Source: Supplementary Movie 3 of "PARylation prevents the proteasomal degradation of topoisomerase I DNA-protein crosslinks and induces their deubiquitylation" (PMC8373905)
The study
The authors track single TOP1 molecules in live human osteosarcoma U2OS cells, and test how poly(ADP-ribose) modification, its removal by the enzyme PARG, and the proteasome bear on TOP1 that is covalently trapped on DNA by the drug camptothecin (CPT).

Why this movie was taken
It is one of a set comparing cells before treatment and after DMSO, a proteasome inhibitor, a PARG inhibitor, CPT, or CPT with either inhibitor. This one is the solvent control: DMSO, in which CPT is dissolved, with no drug (2 h in the matching figure). Cells were transfected with human TOP1 fused to HaloTag, labelled with the fluorescent ligand Janelia Fluor 549. The orange signal is labelled TOP1. Single panel, 500 frames, filmed on a custom-built Nikon microscope with a 100x objective and inclined illumination. No clock or scale bar is visible in the frames supplied; frame interval and pixel size are not stated.

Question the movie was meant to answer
In cells given only the solvent, how do individual TOP1 molecules behave, whether moving or staying in place, and how many are seen?

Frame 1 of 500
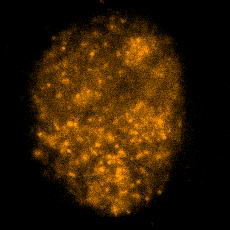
This is the nucleus of a U2OS cell, where TOP1 keeps DNA from becoming overwound. As polymerases advance they twist the helix; TOP1 clamps around it, cuts one strand through a brief covalent bond between its active-site tyrosine and the DNA, lets the strand swivel, then reseals it and leaves. CPT blocks the resealing step and traps the enzyme on DNA, but this cell received only DMSO, so its covalent complexes should be short-lived. The movie asks how TOP1 divides its time between searching and holding still when nothing traps it.

At the start, labelled TOP1 is almost confined to the nucleus, as expected for a chromatin enzyme, with the surrounding cytoplasm nearly dark. It fills the interior as a grainy haze, probably fast-moving molecules smeared within the exposure plus some out-of-focus ones, and also forms many compact spots, most crowded in one half. Those spots may be molecules held long enough to image sharply, though some could be several overlapping. A few broader patches of TOP1 are probably nucleoli, where it is known to concentrate on heavily transcribed ribosomal DNA; no nucleolar marker confirms this. The molecules are too dense to count reliably here, and one frame cannot separate bound from mobile ones.

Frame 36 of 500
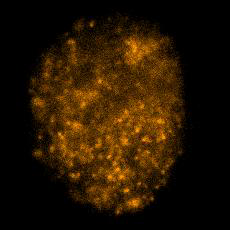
TOP1 is turning over quickly at most sites, as expected of an enzyme that can finish its cut-and-reseal cycle and leave. About half of the compact spots present at the start have no counterpart in the same place only three frames later, and by frame 36 about three-quarters have none, so most stays last a few frames at most. Dye blinking, bleaching and movement out of focus also make spots vanish, so these are not all unbinding events.

A minority of sites stay occupied: one spot at the nuclear edge is there in every frame, hardly moving, and another just inside the lower border holds until about the end of this stretch. Each could be one long-held molecule or several together or in turn; the crowding hides which.

The largest probable nucleolus keeps its place while its inner grain changes, which suggests a steady pool with exchanging members. TOP1 is also enriched in nucleoli in living Drosophila cells, where the enrichment responds to changes in transcription (PMC8661406). The nucleoplasmic haze has thinned by about a fifth, probably from bleaching rather than TOP1 loss.

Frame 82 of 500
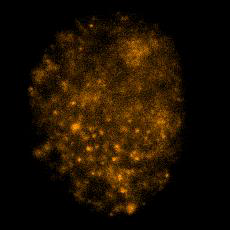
TOP1 still turns over at most sites, but a minority of sites stay occupied far longer, consistent with a brief search-and-leave cycle plus some longer holds. Inside the lower half of the nucleus, two neighbouring spots sit side by side from about frame 42; one drops away within two frames at 63–65, while the other keeps its place and brightness through every frame to the end. Such independent, abrupt loss is what separate single molecules would give, whether by release or bleaching.

A brighter site nearer the nuclear edge instead changes from compact to elongated, splits briefly into two spots and becomes compact again. It is probably a small neighbourhood hosting several TOP1 molecules, perhaps a transcriptionally active region, rather than one fixed enzyme. The recurring edge spot and the lower cluster also persist.

The largest probable nucleolus remains enriched but dimmer, and the surrounding haze is thinner. Progressive bleaching probably explains both, and individual spots now stand out better.

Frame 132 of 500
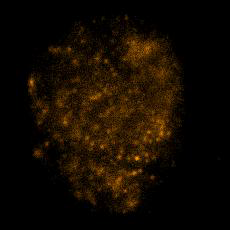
TOP1 continues to exchange at most sites, and even the brightest spots are not permanent. The most conspicuous compact spot in the lower half of the nucleus falls to about a quarter of its brightness between frames 87 and 89, leaving a weak signal that strengthens again near 108. A drop this abrupt could be release of one or more TOP1 molecules, but bleaching of the dye would look the same; the later recovery favours new arrivals at the same neighbourhood.

Other places fluctuate without emptying. In the lower half, one site is bright early, weaker around frames 94–108, brighter near 116, faint again near 124, then sharply bright at 130–132; the lower cluster also dims and recovers before spreading out. Changing numbers of TOP1 on a stretch of chromatin would explain this better than one continuously held enzyme, although blinking and focus remain possible. One spot at the nuclear edge stays occupied in every frame, so longer retention still occurs without CPT.

The largest probable nucleolus stays enriched while its grain shifts. Dimming elsewhere, probably bleaching, means that fewer visible molecules need not mean less TOP1.

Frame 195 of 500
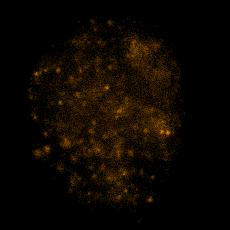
TOP1 now shows its range of holding times more clearly, from sites emptied within a few frames to sites occupied throughout the interval. In the nuclear interior, one compact spot appears by about frame 144 and holds to 195, while a close pair beside the enriched patch at the nuclear margin is occupied throughout, its outer member nearly doubling in brightness around 164–176, as a second labelled TOP1 joining would. A spot on the opposite edge is present in every frame. The brighter edge spot above it dims after about 147, brightens again near 177 and is abruptly lost by 186, so that retention was not indefinite.

Nearer the centre, a group of TOP1 spots appears by 143 and is gone by about 172. One member holds its place until about 168, while its neighbours rearrange from one frame to the next. At 153 a faint streak links two of them for that single frame, probably TOP1 moving during the exposure, though overlapping neighbours would look similar. Such grouping could mark transient demand for untwisting, but nothing here reports transcription.

The probable nucleolus remains enriched. The haze keeps thinning, probably by bleaching, which also shortens apparent holding times.

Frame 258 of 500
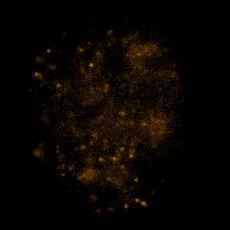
TOP1 continues to show both long and short holds, now with a site that flickers rather than emptying. In the lower half of the nucleus, two neighbouring sites are occupied by frame 227. One is present in every frame to 258; the other keeps its place too, but dips for a single frame at 237 and again around 242, each time returning at once to the same brightness. So quick a return suggests one held TOP1 whose dye blinks or that shifts briefly out of focus, more than release and replacement by a second molecule.

The close pair at the nuclear margin proved temporary: both spots hold to about 212, the inner one fades by 218 and the outer one disappears at 223–224, so neighbours leave independently. The TOP1-enriched patch beside them remains, so the local pool outlasts those spots. Elsewhere, an especially bright spot lasts only about seven frames around 247, a much briefer stay, while the edge spot persists in every frame and a broader lower-edge cluster recurs.

The nucleoplasmic haze thins further, probably by bleaching, but the largest probable nucleolus still stands out.

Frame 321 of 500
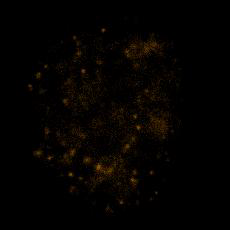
TOP1 occupies a few sites for a long stretch while the chromatin around them keeps turning over. In the lower half of the nucleus, two nearby sites are occupied by frame 269 and remain so to 311. The brighter one is strongest and broader at 311, then by 321 is weaker and spread beside a neighbouring spot. A second TOP1 arriving close by would explain that better than one fixed molecule, and these may be places visited repeatedly to relieve twist, though nothing here reports supercoiling.

Neighbours can hold for very different times. Of three TOP1 spots in a row at 258, one lasts only about three frames and another goes abruptly at 263–264. The third dips out briefly near 262, then holds its brightness until it vanishes at about 307, the all-or-none loss expected of a single labelled molecule. The broad patch beside them has dispersed by 279, so it was a passing gathering rather than a stable compartment.

The edge spot persists throughout. Both large enriched patches, probably nucleoli, also hold as the surrounding haze dims, probably by bleaching.

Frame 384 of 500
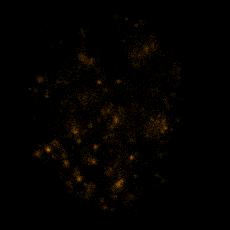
TOP1 still turns over at most sites, but some stretches of chromatin keep hold of it, or keep recapturing it. In the lower half of the nucleus, one site is occupied from about 322 to 384, shifting only slightly, as a molecule riding on slowly jiggling chromatin would; it nearly doubles in brightness around 354, as if a second labelled TOP1 joined it. A neighbouring site is compact from 321 to 342, spreads by 353, is faintest near 366–370, then bright again by 374 and displaced at 384. That favours several TOP1 visits within a small neighbourhood, though blinking and focus could contribute.

The most striking gathering is at the lower pole, where an intense TOP1 cluster forms by about 354, stays bright to about 362 and has spread and faded by 374. Other stays are short: the brightest spot at 321 is gone by 325, and a close pair resolves only around 360–365. A spot near the lower probable nucleolus holds until about 346, whereas the edge spot persists throughout.

The two probable nucleoli now part ways: the lower one keeps nearly all its signal while the upper loses about a third and turns patchier. Uniform bleaching alone would not separate them; different TOP1 exchange or a slight focus change could.

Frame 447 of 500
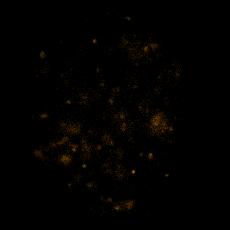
TOP1 is still leaving most sites quickly, while a few regions hold or regain it. Most of the bright spots in the lower half of the nucleus at 384 have gone or faded by 395. An intense spot lasts about ten frames, from 403 to 412, before vanishing in one; another flares at 426–427 on a weaker signal that is gone by 430, consistent with short binding, though blinking could contribute.

Near the lower pole, a TOP1 cluster is established by about 395 and stays until 447, changing from compact to elongated. Several molecules sharing a busy stretch of chromatin would fit that better than one trapped enzyme. Just above it, one spot holds near-constant brightness in every frame to about 441, drifting a few spot-widths at most, then disappears at once. That is how a single TOP1 bound to slowly moving chromatin should look when it releases or bleaches.

In the sparser upper half, an isolated spot switches on at 426 and holds to 447, another candidate for one bound molecule, and two edge sites remain occupied for most of the interval. The probable nucleolus at the nuclear side brightens by more than half between about 417 and 445 while the rest of the nucleus barely changes, so TOP1 is gathering there or it is coming into focus. The upper one is patchier.

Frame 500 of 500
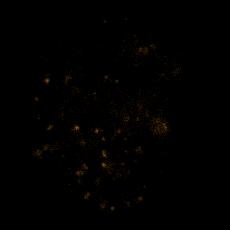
TOP1 ends the movie still leaving most sites quickly while holding or revisiting a few. The isolated molecule candidate in the upper half stays in every frame from 426 to 495, apart from a brief neighbour at 473, and is lost within a single frame. One bright step on and one step off fit a single TOP1, ended by release or bleaching. Near the nuclear edge, two neighbouring TOP1 spots appear by 456; one vanishes at 483–484 while the other site remains occupied to the end, so neighbours need not leave together.

The lower-pole cluster persists to about 476 and has dispersed by 482, so that concentration was temporary. Around 467–473, spots and elongated streaks come and go between it and the interior, with a continuous trail at 469, probably TOP1 moving during the exposure. Two interior sites hold to 500, one weakly occupied since about 457 and brighter from 477, the other bright from about 484. The edge spot persists, far dimmer than at first but with no single drop to nothing, so it is more likely several labelled molecules than one. The probable nucleolus at the nuclear side remains enriched but dimmer, and the upper one is reduced to a small patch.

Without CPT, then, long holds occur alongside rapid turnover. Imaging alone cannot tell covalent from noncovalent binding, and bleaching prevents reading the falling signal as TOP1 degradation.

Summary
TOP1 relieves DNA twist by binding, cutting one strand, letting it swivel, resealing and leaving. Without CPT to block resealing, most covalent complexes should be brief. At frame 1, TOP1 filled this nucleus as a dense haze, probably mostly mobile or out-of-focus molecules, with crowded compact spots. About half of those spots had no counterpart three frames later and three-quarters had none by frame 36; turnover stayed fast to the end. A minority held longer: one in the upper half from 426 to 495, lost in a single frame, and a lower-half site from 322 to about 392. Some sites dipped for a frame or two and returned at the same brightness, which looks more like blinking than refilling. Local gatherings formed and dispersed, including lower-pole clusters at about 354–370 and from 395 to about 480. Two broad patches, probably nucleoli, stayed enriched as the haze thinned, though the upper one had shrunk to a remnant by 500. The general dimming is most easily explained by bleaching; it does not show TOP1 loss.

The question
The movie answers much of it. TOP1 behaves as a mixed population: in frame-by-frame tracking about 60% of detected spots lasted one frame, and only about 4% reached ten frames, though that minority supplied roughly 40% of all detections. The short tracks include noise and crowded mislinks. Movement shows only as spots rearranging between frames and brief streaks (153, 469). Counts depend on visibility: spots standing out from local haze rise from about 30 at frame 1 to 60 at 258 and 80 at 384 as the haze clears, then fall to about 45 at 500, whereas spots above a fixed brightness fall throughout, as bleaching predicts. In the companion movies, one cell each, stays of ten frames or more supplied about 27% of detections before treatment and 68% after CPT, and the spot pattern 36 frames apart matched itself far better after CPT (correlation 0.56, against 0.15 before treatment and 0.26 here). So this solvent control resembles the untreated cell more than the CPT cell, although single cells with different labelling cannot give a treatment effect. Without a stated frame interval, holds cannot be converted to seconds.

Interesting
First, one spot at the nuclear edge is present in every frame from 1 to 500. It barely moves, is broader than the isolated single-molecule candidate, and dims gradually to about a quarter rather than in one step. It is therefore probably several labelled molecules: TOP1 held at the lamina or a chromatin site, or an immobile aggregate or stuck dye. I am confident it persists but unsure of its identity. Free-ligand and catalytically dead TOP1 controls, a lamin marker and local photobleaching would separate these.

Second, the two probable nucleoli diverge. They are equally bright at the start and still similar near 260, but by 384 the one at the nuclear side is about twice as bright as the upper one, and about three times at the end. It even brightens between 417 and 445. They may differ in rDNA transcription or TOP1 exchange, though focal drift or uneven illumination could suffice. Confidence in the divergence is high, in the cause low; a nucleolar marker, z-stacks and RNA polymerase I inhibition would test it.

Third, some neighbourhoods keep regaining TOP1. One in the interior is bright early, occupied only intermittently mid-movie, then bright again in the last 150 frames, and is occupied in about 73% of frames against a typical 23% for interior places of the same size. It was picked because it recurs, so confidence is moderate for recurrence and low for cause, perhaps bursts of transcription. Two-colour sparse labelling would distinguish replacement from blinking; a nascent-RNA reporter would test the link.

